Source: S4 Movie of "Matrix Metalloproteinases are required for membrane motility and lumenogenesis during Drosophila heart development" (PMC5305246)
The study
The authors ask what the two Drosophila matrix metalloproteinases, Mmp1 (secreted) and Mmp2 (membrane-anchored), do while the embryonic heart forms. In this process two rows of cardioblasts, one on each side, move as groups to the dorsal midline, meet their partners and enclose a lumen. They compare wild-type and mutant embryos.

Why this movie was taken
It is one of four matching movies of the extracellular matrix around the forming heart (wild type, mmp1, mmp2 and double mutant). This one is a live mmp1,mmp2 double mutant embryo. Green is Vkg-GFP, a gene trap that tags Collagen IV, a matrix protein; nuclei and cell membranes are not separately marked. Single panel, posterior to the right. Each frame is a projection of a 20–30 µm confocal stack (1 µm steps), one per minute; the printed clock runs from 0 to 29 min. Scale bar 25 µm. The exact embryonic stage is not stated for the movie.

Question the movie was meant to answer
Where is Collagen IV found around the cardioblasts without Mmp1 and Mmp2, and how do its distribution and the cardioblast rows change over time?

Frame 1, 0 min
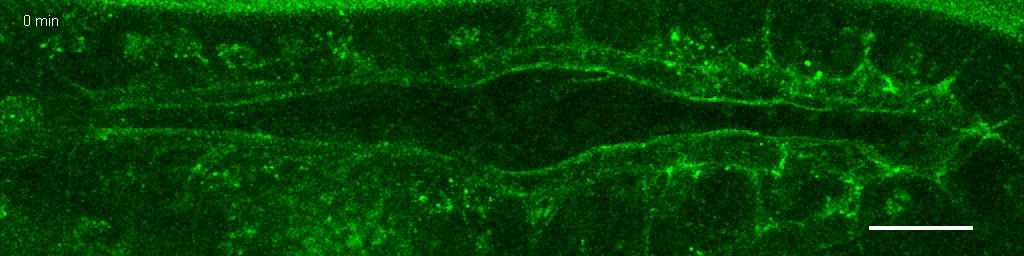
The embryonic fly heart is built from two rows of cardioblasts, flanked by pericardial cells, that travel beneath the closing dorsal epidermis to the midline, pair up and enclose a lumen. In other work, hemocytes and fat body supply much of the Collagen IV in embryonic basement membranes, which give migrating cells adhesion and guidance cues but can also restrain them. Mmp1 and Mmp2 can cleave matrix proteins, so the double mutant tests whether the rows can advance, meet and remodel their matrix without this activity.

Here the rows are still apart. Vkg-GFP forms a nearly continuous line along each side of a dark midline gap, about 25 µm across at its widest and under 10 µm toward both ends, so closure is probably more advanced there. Collagen IV can therefore be deposited along the rows without either protease. At the widest region a fainter second line runs lateral to the first; the cardioblasts probably lie between the two, with matrix on both faces, though their membranes are unmarked. Laterally, Vkg-GFP puncta may be secretory cargo in pericardial cells or hemocytes, and posterior strands may be alary muscle or other attachments. Whether the gap is merely early or abnormally delayed cannot be judged from one frame.

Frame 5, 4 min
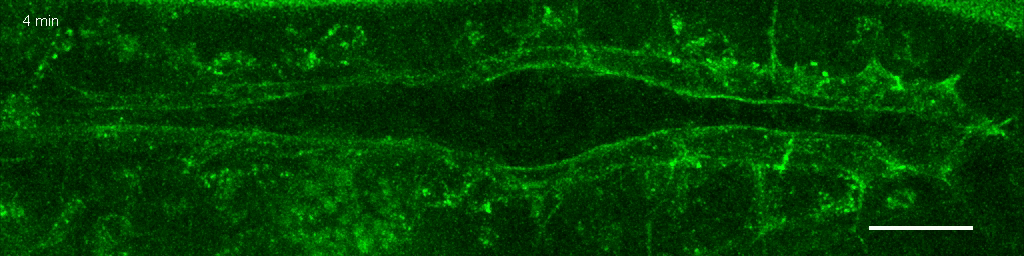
The cardioblast rows have barely advanced in these four minutes. The gap between the inner Collagen IV lines narrows by perhaps 1 µm at its widest, within minute-to-minute variation. In the posterior narrow stretch the rows also draw about 1 µm closer, from roughly 7.5 to 6.5 µm: one line moves inward by a little over 1 µm while the other shifts slightly outward, so a small sideways drift of the embryo is laid over real convergence. Four minutes is too short to call the rows stalled, since cardioblast migration is slow.

The matrix lines stay continuous and keep their curvature, so Collagen IV probably sits in a stable sheet that moves with the cells. The posterior strands also keep their anchor points, consistent with lasting attachments.

The lateral Vkg-GFP puncta are more dynamic: clusters rearrange each minute, and a short row of puncta becomes visible at the far anterior by 3–4 min. This probably reflects vesicle traffic or moving hemocytes, although cells entering or leaving the projected depth could look similar.

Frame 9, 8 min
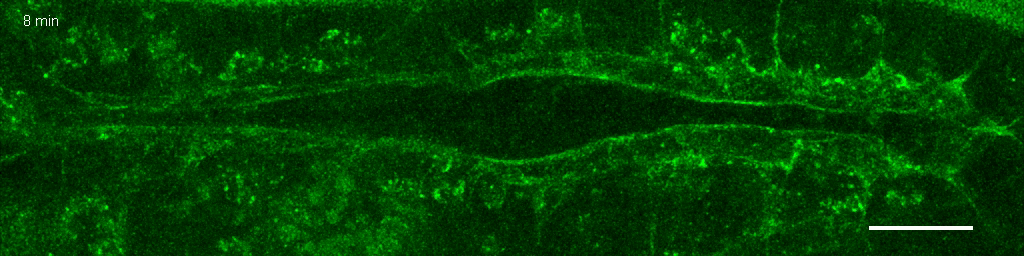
The two cardioblast rows are now converging. Across the widest region the inner Collagen IV lines approach from about 24–25 to 21 µm, with both sides moving inward by similar amounts, so this is not drift. The narrowing builds from minute to minute and is clearest after 6 min. The advance is shared along the rows but uneven: the stretch toward the anterior closes by nearly 2 µm and the posterior narrow stretch by about 1 µm, while the middle, which started furthest behind, moves most.

The fainter lateral lines in the widest region also move medially, so matrix on both faces probably travels with the cells. The inner lines remain unbroken as their bulge flattens, and no distinct Vkg-GFP strand bridges the gap. Movement over this interval therefore does not need either protease, though slower than normal migration remains possible. The cardioblasts may be crawling, or may be carried partly by the closing epidermis; this label cannot separate the two.

The posterior strands persist, their pointed junctions suggesting tension as the rows shift, while the lateral puncta keep rearranging.

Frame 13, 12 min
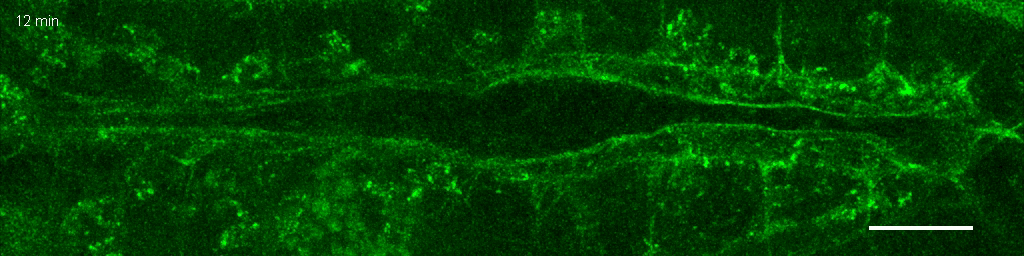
Convergence of the cardioblast rows has nearly paused. Across the widest region the inner Collagen IV lines stay about 21 µm apart, wavering by up to about 1 µm between minutes, so the earlier inward step is retained but not extended. Some wavering is expected of normal cells: in wild-type embryos cardioblasts step forward and back with a period near 1.5 min (PMC13227416), faster than one frame per minute can follow. A pause of several minutes is longer than that cycle and may reflect adhesion, attachments or the overlying epidermis. It cannot be attributed to protease loss without wild-type timing.

Posteriorly, the rows close by only about 0.5 µm, mostly by one line, close to the frame-to-frame scatter. The tapered posterior strands hold their junctions, consistent with attachments under tension.

On one side of the widest gap, the sharp Collagen IV line becomes fainter and more diffuse from 9 min, its width rising from about 1.5 to 2.2 µm, but it remains unbroken. The matrix sheet probably tilts or shifts in depth as the cells beneath it change shape; breakdown is not evident. Lateral puncta still rearrange, and no Collagen IV strand bridges the midline.

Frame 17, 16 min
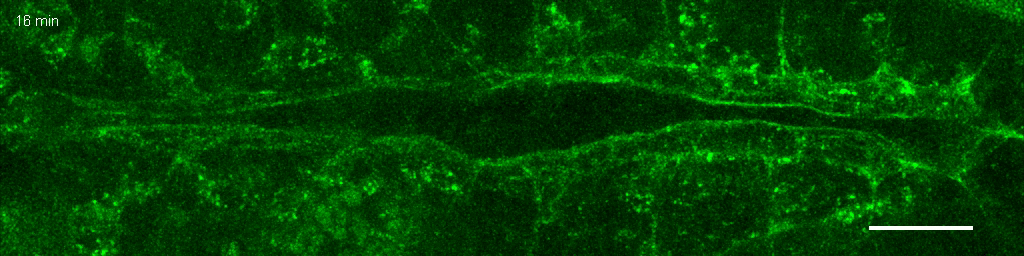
One cardioblast row takes a step inward along the widest region. Between 12 and 13 min its inner Collagen IV line moves about 1.4 µm toward the midline over a stretch roughly 25 µm long and then mostly holds, while the opposite row hardly moves; the widest separation falls from about 21 to 19 µm. Because several cell widths move together within a minute, a group of neighbouring cardioblasts probably advances as a unit. In the opposite row, the shoulder just anterior to the widest region flickers in and out by about 1 µm, brief movement rather than lasting advance, and ends in a step beside the still-lagging segment.

The matrix bends without a clear break and still forms no bridge across the midline, so it appears pliable despite the missing proteases. Most posterior strands keep their junctions, but a bright Collagen IV bar that crosses the width of one row begins to dim from about 14 min.

Lateral to the anterior rows, cell-sized rings of Vkg-GFP puncta move several micrometres, with neighbouring clusters heading in opposite directions. Drift cannot explain this; it favours motile cells, probably hemocytes carrying Collagen IV, over vesicle traffic within stationary cells.

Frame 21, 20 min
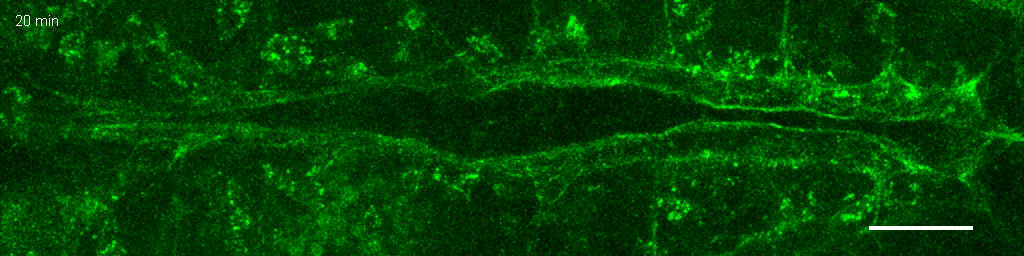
Collagen IV beside the posterior part of one row is rearranged while the rows advance little. The bright bar that crossed this row is lost from view by 20 min, as is a thin strand running laterally from near its base; the matching strand on the opposite side stays bright, so bleaching does not explain the loss. The matrix may have been released or pulled flat, or may have left the imaged depth. If it was removed, that happened without Mmp1 or Mmp2.

The widest separation is about 18 µm, only marginally narrower. Just posterior to it, the row that stepped inward earlier gains about another 1 µm after 18 min. Its inner Collagen IV line, like the opposite one, is now a broader band, close to 3 µm across, probably as the matrix sheet tilts or thickens over changing cells. Where the wide gap meets the narrow posterior stretch, a step in the opposite row sharpens, and the lines are about 5 µm apart there and 3.6 µm farther back. The dark space between them brightens no more than two blurred lines drawing close would produce, so there is no sign of a matrix bridge.

Lateral to this site, a punctate cluster travels about 8 µm posteriorly while the adjacent matrix hardly moves, supporting a migrating hemocyte.

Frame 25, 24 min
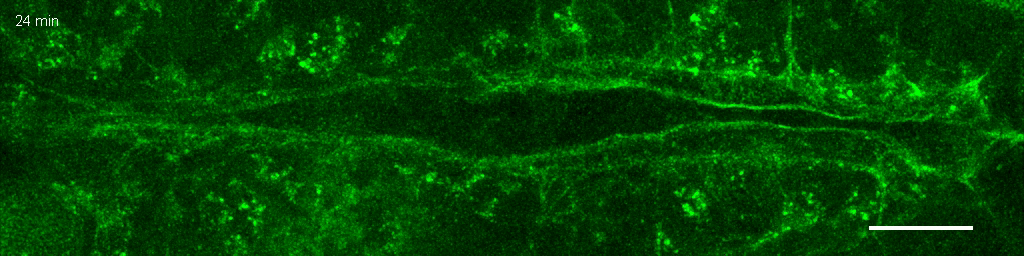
The cardioblast rows have paused again. Their widest separation stays near 17–18 µm, and the narrow posterior stretch holds near 3.5–4 µm, so closure is not spreading from that end, and no Collagen IV bridge appears between the rows there.

Only one stretch moves perceptibly: just posterior to the widest region, one row eases toward the midline by up to about 1 µm, close to the minute-to-minute scatter. The inner Collagen IV lines stay unbroken, and along the wide middle they remain broad bands while the posterior lines stay thin and sharp, so the change in the matrix is local. The region where the transverse bar disappeared does not recover its signal. On the opposite side a thin lateral strand keeps a forked, tent-shaped base where it joins the row; alary muscles have delta-shaped attachments to the heart in other work (PMC4068974), so it may be one of these under tension.

The probable hemocytes remain much more mobile. Lateral to the anterior rows, a ring of Vkg-GFP puncta moves posteriorly by about 7 µm in four minutes and closes on a neighbouring cluster. Such motility evidently does not require Mmp1 or Mmp2, while the rows move little.

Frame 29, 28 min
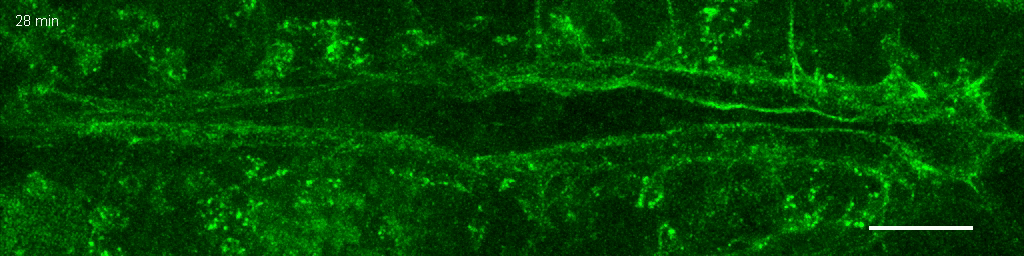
The rows advance again, but unevenly. Just posterior to the widest point, one row's inner Collagen IV line dips toward the midline by about 1–1.5 µm, mainly from 27 min, narrowing the gap there from about 15.5 to 13 µm. The widest separation hardly changes, at about 17–18 µm, and the posterior narrow stretch stays near 3.5–4 µm. The opposite row's step keeps smoothing. Cardioblasts probably advance a few at a time, with neighbours then adjusting, although tilting of the matrix could add to these shifts. Collagen IV becomes clearer on the lateral face of the advancing row, outlining a dark, cell-wide band and supporting matrix on both faces.

Lateral to the opposite row, a probable hemocyte shifts slightly posteriorly, then reverses and travels about 11–12 µm anteriorly in three minutes, its puncta changing from a compact cluster to an open ring while the nearby matrix barely moves.

Since the start, the widest gap has narrowed by about 7–8 µm without either protease, yet the middle remains open and no enclosed lumen is evident. The matching wild-type embryo closes from about 21 to 11 µm over the same time, which suggests slower closure here, though one embryo of each kind at unmatched stages cannot prove a delay.

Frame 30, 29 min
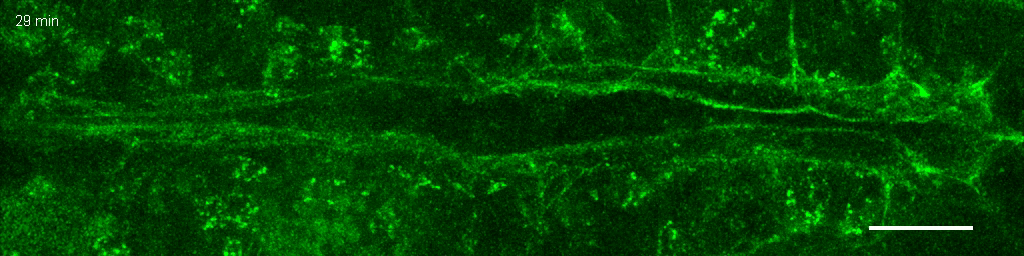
The cardioblast rows hold position in this last minute. The inner Collagen IV lines stay about 17 µm apart at the widest region, any inward shift of the advancing row being about 0.5 µm, within scatter. The opposite line looks fainter and patchier toward the posterior narrowing, but one frame cannot distinguish loss of matrix from tilt or a depth change.

The probable hemocyte lateral to this opposite row continues anteriorly by about 3 µm, and its open ring collapses into a looser group of puncta. Puncta on the nearby lateral matrix hardly move, so the cell is crawling and reshaping rather than drifting.

The movie therefore ends with Collagen IV lining both rows and partly outlining their lateral faces. Without either protease, the matrix still bends and travels with rows that advance in small, uneven steps. The middle remains unclosed, with no evident lumen. Excess or slackened matrix might hinder the cells, but testing that needs several staged embryos and matched Collagen IV levels.

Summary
In the embryonic fly heart, two rows of cardioblasts migrate to the dorsal midline, pair and enclose a lumen, while the surrounding matrix must both support and follow them. In this mmp1,mmp2 double mutant, Vkg-GFP shows Collagen IV already lining the midline-facing side of both rows at 0 min, when they are about 25 µm apart at the widest point. The rows close in small, uneven steps: to about 21 µm by 8 min, a pause to 12 min, a step of one row to about 19 µm at 13 min, then slow progress to about 17 µm at 29 min. The posterior narrow stretch tightens from roughly 7.5 to 3.7 µm. Collagen IV bends and travels with the rows, so the sheet is pliable without either protease. Along the wide middle its lines broaden from about 1.5 to nearly 3 µm, and a bright Collagen IV bar crossing one row posteriorly is lost between 14 and 20 min. Adhesion, attachments and the closing epidermis probably share in setting the pace. Punctate clusters, probably hemocytes, crawl several micrometres within minutes. The middle is still open at 29 min.

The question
The movie answers this largely. Without Mmp1 and Mmp2, Collagen IV lines the midline-facing side of both rows in every frame and, less completely, their lateral side, best seen at 0, 8 and 29 min. In the middle the inner lines start thin and sharp and become broad bands by 20–29 min, while posterior lines stay thin; tilt, depth change or real redistribution could do this. In the wild-type movie the corresponding lines stay about 1.4–2.2 µm wide. The rows converge (compare 0, 8 and 29 min) but do not close in the middle, and no midline bridge or enclosed lumen appears. From the same gap of about 21 µm, the wild-type embryo closes by about 8 µm in 20 min and this one by about 4 µm. That fits slowed migration and a less ordered matrix, but it is one embryo of each kind with stages unstated, and Collagen IV amounts cannot be compared across recordings.

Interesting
1. One row advances about 1.4 µm within a minute along a stretch of several cells, then mostly holds (12–13 min), with long pauses elsewhere. This could mean groups of cardioblasts pull together against a resisting matrix. In wild-type embryos cardioblasts step forward and back every 1.5 min or so (PMC13227416), too fast for this frame rate. I am fairly sure of the step, less of its cause. Membrane-labelled cardioblasts imaged with Vkg-GFP every few seconds, plus laser cuts of matrix or epidermis, would test it.

2. Lateral rings and clusters of Vkg-GFP puncta move independently of adjacent matrix, one reversing and travelling about 11–12 µm in three minutes (25–28 min). They are probably hemocytes, on which about 70% of embryonic Collagen IV depends (PMC5714436). I am fairly sure they are motile cells, unsure of identity. A hemocyte marker would identify them; removing hemocytes would show whether the heart's own matrix depends on them.

3. Most posterior strands keep pointed, tent-like junctions as they and the rows shift several micrometres posteriorly (0–29 min), but on one side a transverse bar and a lateral strand vanish by 20 min. The tent-like strands may be alary muscles, which attach by delta-shaped ends (PMC4068974). I am moderately sure of tension and unsure whether the lost strand was removed, detached or left the imaged depth. A muscle marker with deeper stacks would decide, and recoil after cutting would test restraint.

